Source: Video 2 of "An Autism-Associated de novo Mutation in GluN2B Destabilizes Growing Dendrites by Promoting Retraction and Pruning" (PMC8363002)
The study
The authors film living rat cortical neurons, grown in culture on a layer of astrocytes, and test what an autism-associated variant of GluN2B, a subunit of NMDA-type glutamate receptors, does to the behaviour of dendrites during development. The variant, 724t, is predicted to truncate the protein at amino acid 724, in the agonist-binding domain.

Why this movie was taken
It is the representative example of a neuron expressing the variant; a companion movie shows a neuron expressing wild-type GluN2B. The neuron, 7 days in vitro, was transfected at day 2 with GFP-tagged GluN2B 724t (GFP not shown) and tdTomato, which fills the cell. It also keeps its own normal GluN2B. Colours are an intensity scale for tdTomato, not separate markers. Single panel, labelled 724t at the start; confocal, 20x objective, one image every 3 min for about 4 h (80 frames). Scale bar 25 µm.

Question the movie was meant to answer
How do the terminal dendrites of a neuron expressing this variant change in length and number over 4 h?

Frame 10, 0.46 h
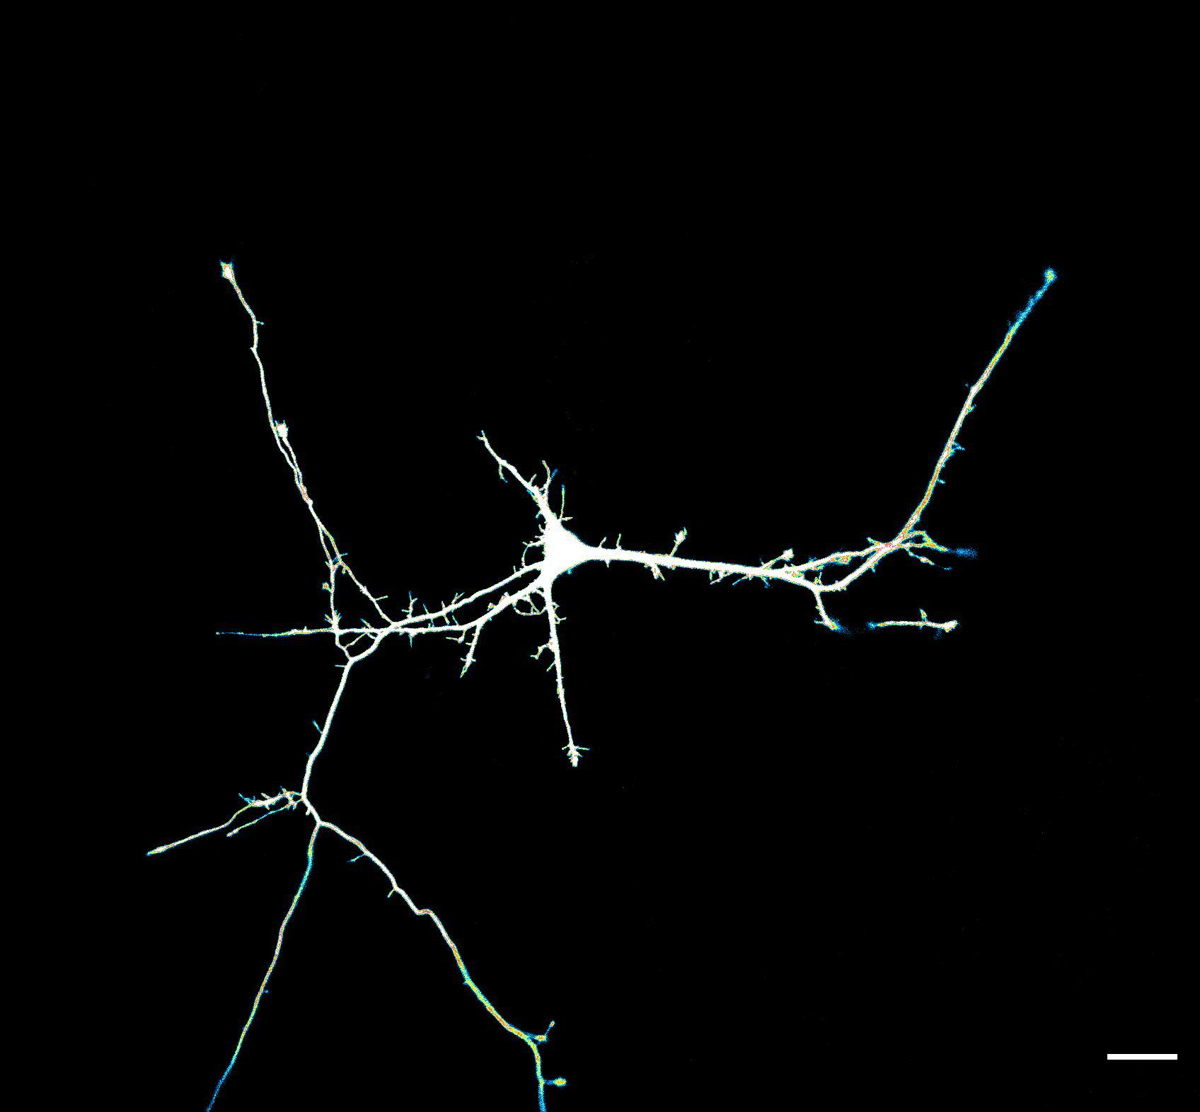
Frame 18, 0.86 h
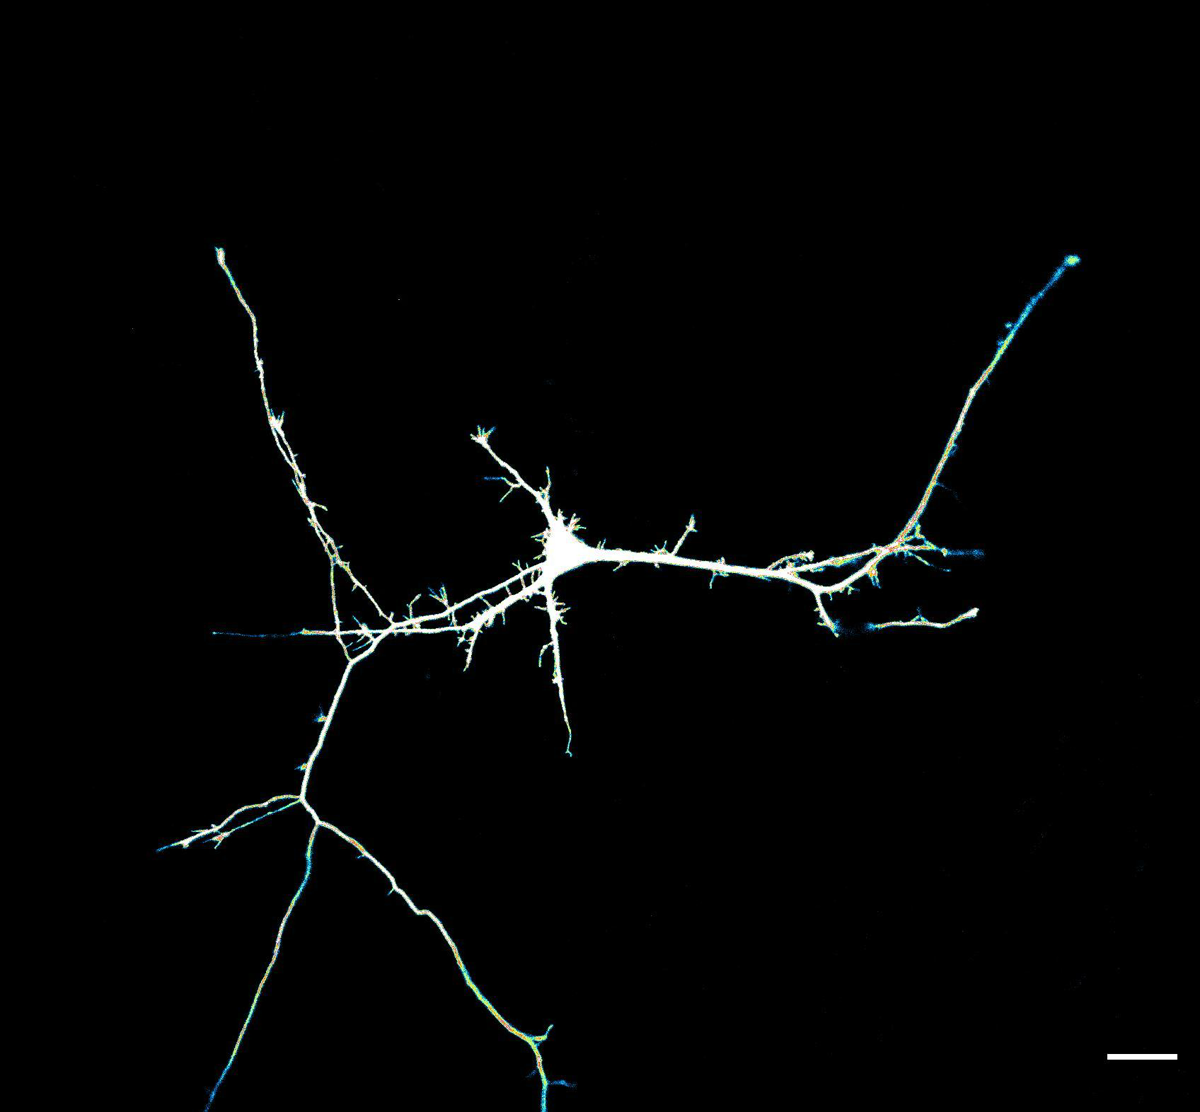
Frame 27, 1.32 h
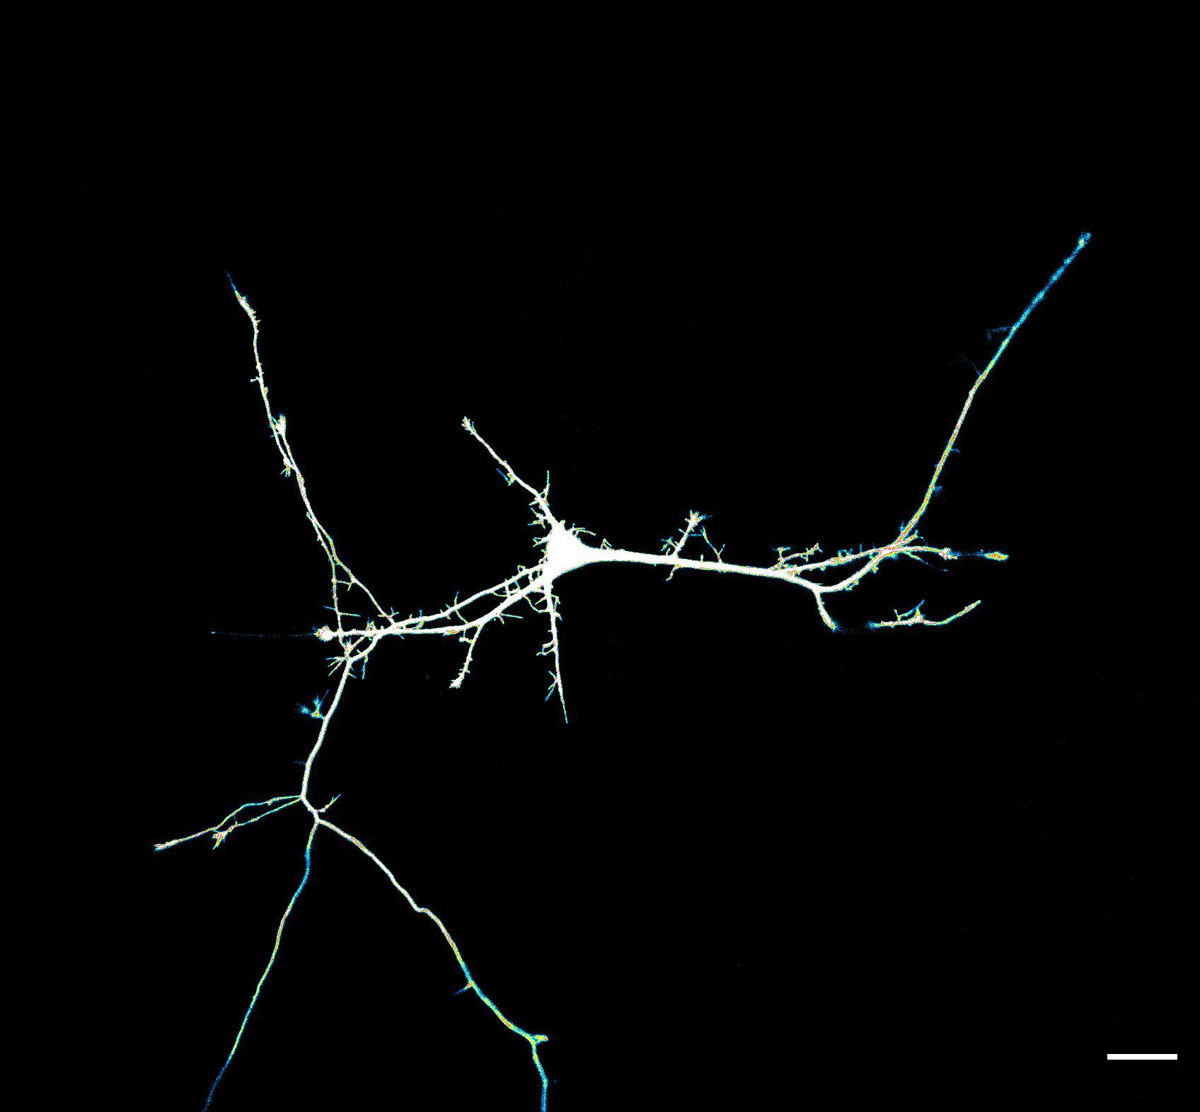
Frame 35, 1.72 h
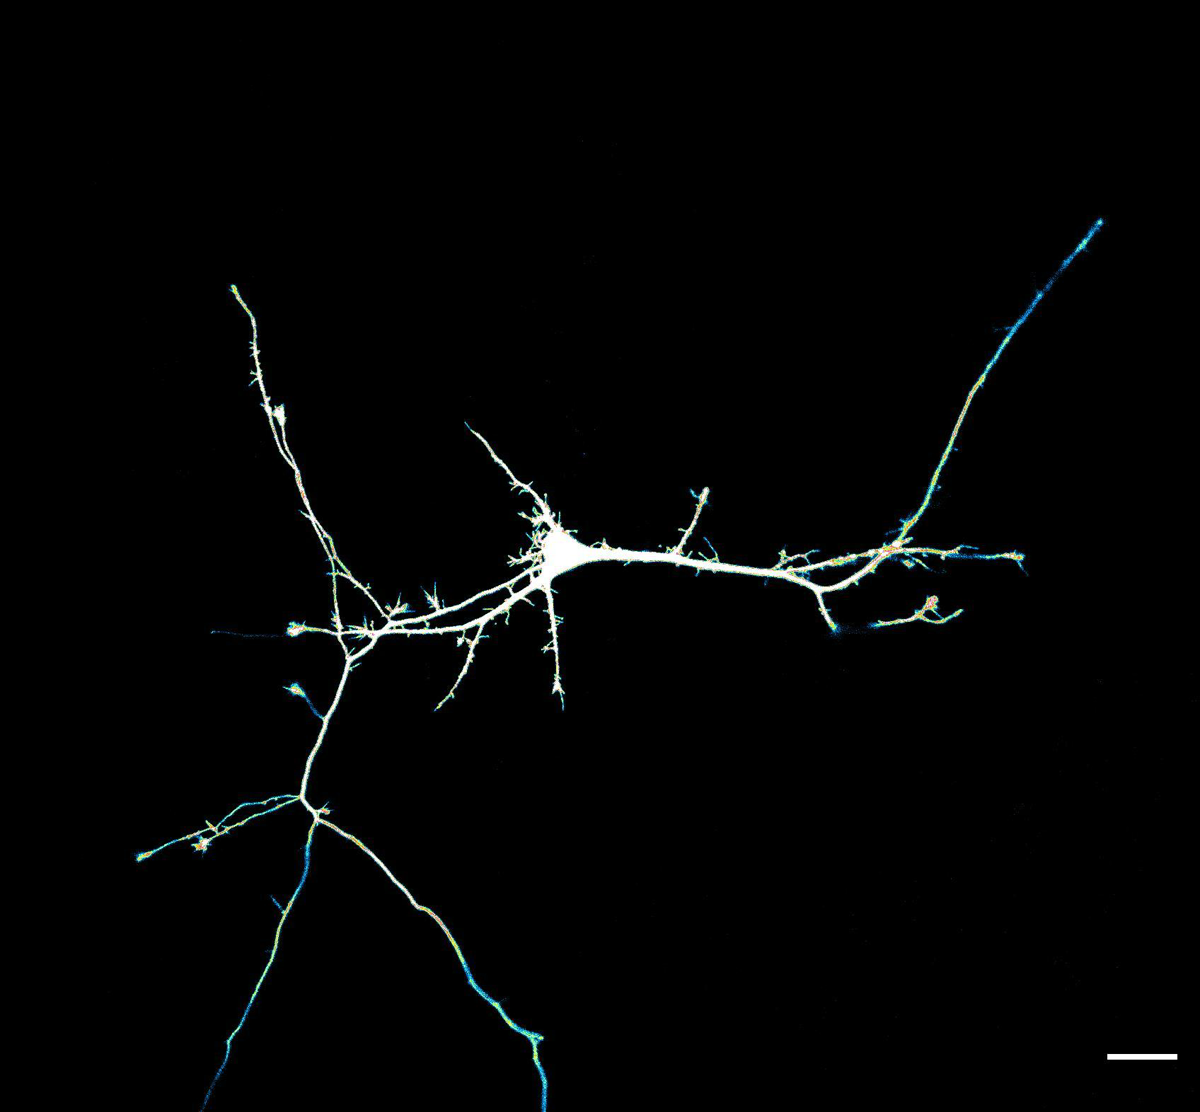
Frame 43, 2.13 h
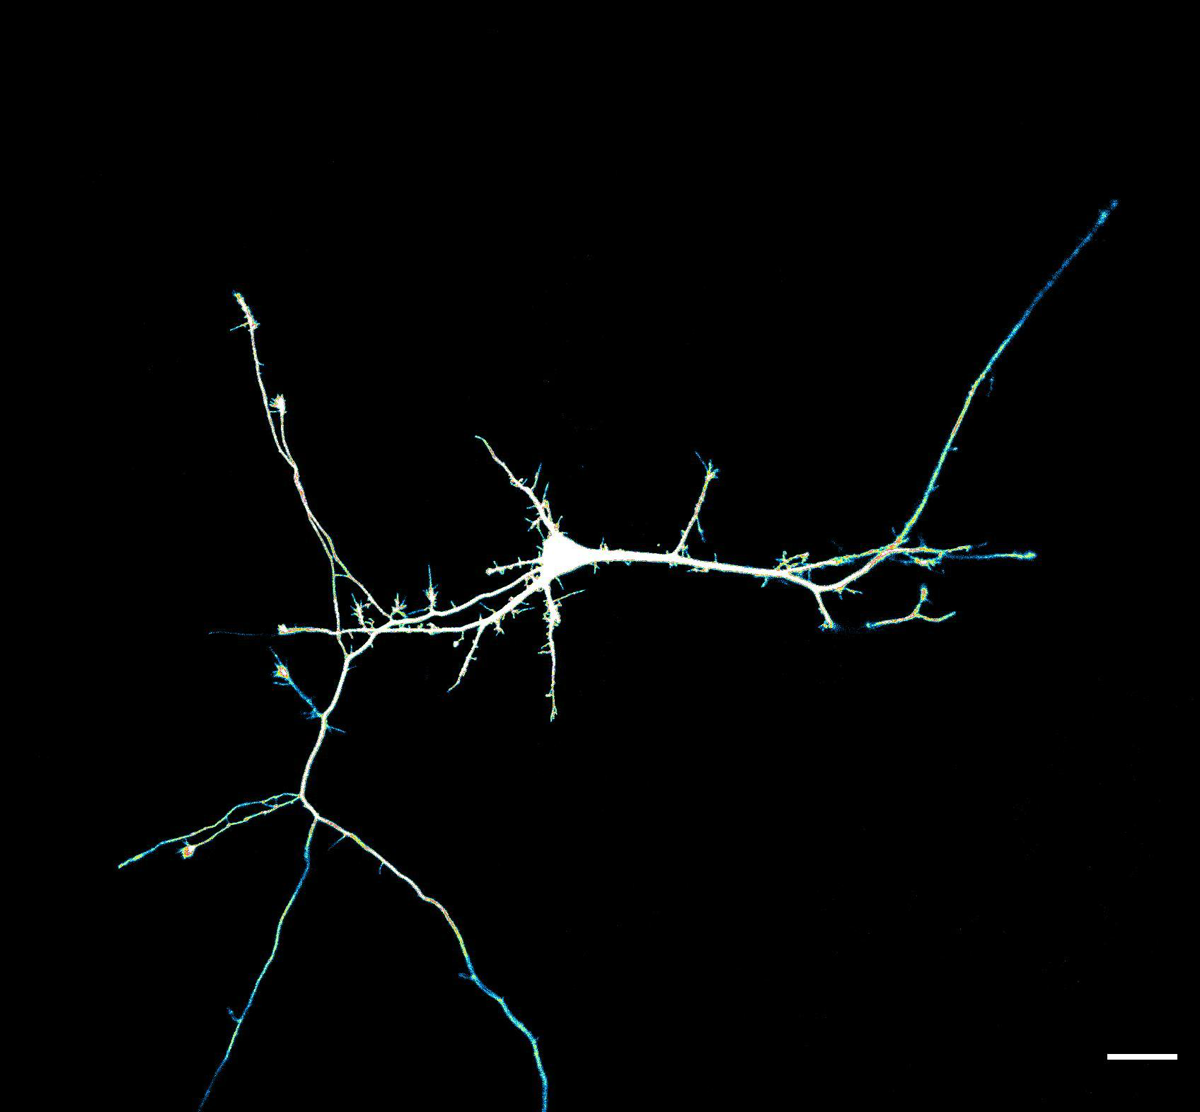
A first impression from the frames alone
A filopodia-bearing wave may cross a branch point and enter one daughter process, rather than collapsing as the notes say. Note 4 says a filopodial cluster on the lower shaft flares and collapses by about 1.2 h. The sampled frames allow another reading. The cluster sits just before the branch point at about 1.0-1.1 h, filopodia appear at the branch point at about 1.2-1.4 h, and a small swelling with filopodia lies on the top of the downward process at about 1.4-1.5 h. Swellings then appear farther along that process at about 1.7 and 2.1 h. This would be one event moving outward at roughly 1-2 µm/min, within the range already noted for waves here. An earlier cluster at 0.2-0.5 h entered the other daughter, the leftward pair. If both are real, successive waves take different exits at the same branch points, so the choice of route could decide which terminal is supplied. The clusters are seen; their continuity and routing are inference.

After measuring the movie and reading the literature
No unbroken wave seen past the branch
A burst of tiny protrusions on a neuron's shaft leans toward a branch point but dies before reaching it, and the protrusions seen later on the long lower process are separate and stay put, although their timing leaves a weak, unproven hint of outward spread.

The reader proposed that a tuft of filopodia on the lower shaft crosses two nearby branch points and travels down the long thin process, and that an earlier tuft took a different exit, into the leftward pair.

The deciding test, an unbroken track through the branch point, came out against this. Protrusions flared at this shaft site in four episodes, and none of the four is seen to continue as one body past the upper branch point. The tuft in question appears at frame 18, leans 2-3 µm toward the branch point, stops about 6 µm short and is gone by frames 25-26. The original note that it collapses fits.

On the downward process the 'swellings' are one or a few thin filopodia on an unswollen shaft. No thick body is found there in frames 16-60. The measure has power: clusters copied from the leftward pair onto this process were found in 20 of 20 trials, and a real travelling cluster in the pair is followed from 4 to 32 µm at about 1.4 µm/min. The downward filopodia stay where they are born, and sites at 34 and 78 µm fire more than once.

Timing leaves a hint for the reader. The main filopodia arise at 12, 34 and 78 µm in frames 28, 32 and 42. A pixel test gave p = 0.003. Counting all births gave no signal (5 of 27, p 0.25-0.67), but that test was weak, and with small events dropped it gave p 0.006-0.058 against random times. Outward lines also fit better than inward ones. Yet when only the order within the burst is tested, p is 0.06-0.32, the best speed changes with threshold, one distal filopodium comes too early, and everything was searched after the fact. A burst of local filopodia is the simpler reading; a faint wave hidden from a cytoplasmic fill remains possible, at about 14%.

The claim of different exits is not supported. In two of two episodes it is the leftward pair that becomes active, each time while the tuft still stands upstream, so passage from tuft to daughter is not shown for either.

The wild-type movie showed no such crossing where viewed, which is weak evidence. The paper's four figures measure terminal dendrites, and its view of this neuron crops most of the downward process. Actin blobs that stall, disperse and turn or split at branch points are known in fly dendrites, outward waves in cultured neurons, and entry into one neurite at the soma. Cause and actin content are untested here, and the statements cover one neuron.

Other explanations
1) A wave crosses both branch points and runs down the thin process, mostly hidden from a fill and seeding stationary filopodia. For: order of the main births (12, 34, 78 µm at frames 28, 32, 42), p 0.006-0.058 for larger events, outward bias. Against: no moving body, tuft stops short, filopodium at 85 µm comes early, null when all events count or when only within-burst order is tested. About 15%.
2) A visible, filopodia-bearing swelling crosses, as the reader wrote. Against: no blob (paste control 20 of 20). About 3%.
3) Display artefact: saturated shaft, brightening over frames 1-4, later dimming. Cannot make discrete filopodia but may hide faint ones and so bias event counts. About 4%.
Different exits on successive waves: not supported. In 2 of 2 episodes the leftward pair became active; neither is shown to come from the tuft.

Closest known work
Nearest: PMC6168249 (opened). F-actin blobs in fly sensory dendrites move both ways at about 1 µm/min, stall where branches emerge, mostly disperse, and turn or split at branch points. Same: local sites with transient protrusions, similar speed, branch-point passage. Differs: fly, F-actin label, minute scale. Nothing is left as new here: route choice at a junction is not shown.
PMC4805541 (opened): outward growth-cone-like actin waves, 2-3 µm/min, in cultured hippocampal neurons; matches the left-pair wave, not a junction.
PMC5372798 (opened): tests the hypothesis that waves made in the soma are distributed randomly among neurites; exit choice at the soma.
PMC13538037 (opened): a somatic actin wave enters a single neurite and biases it toward axon fate; route choice at the soma.
PMC5741660 and PMC12457675, opened: actin waves; returned passages do not address junction routing.
Flynn et al. 2009 (PMC2845293): could not be opened; title links such waves to branching.

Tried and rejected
Left-pair kymograph by path tracing jumped between two processes; replaced. First core-intensity trace lost the downward process; replaced in checks, no travelling brightening seen. Tuft centroid of a check diluted by residual shaft; replaced by a check, which still includes some upstream material in frames 20, 21, 24 and later. Blob-pixel rise in a check is probably left-process material inside a loose box; absent in the tight band of a check. Events at path end (arc 158-170) dropped as endpoint artefacts. My first event-level null was underpowered: 5 injected births among 20 others were detected in only 48% of runs, against 96% for 4 among 4 others; so it cannot be used to dismiss an outward order, and size-thresholded tests were added. Thresholds, speed and start frame were all searched, so no p value is confirmatory.

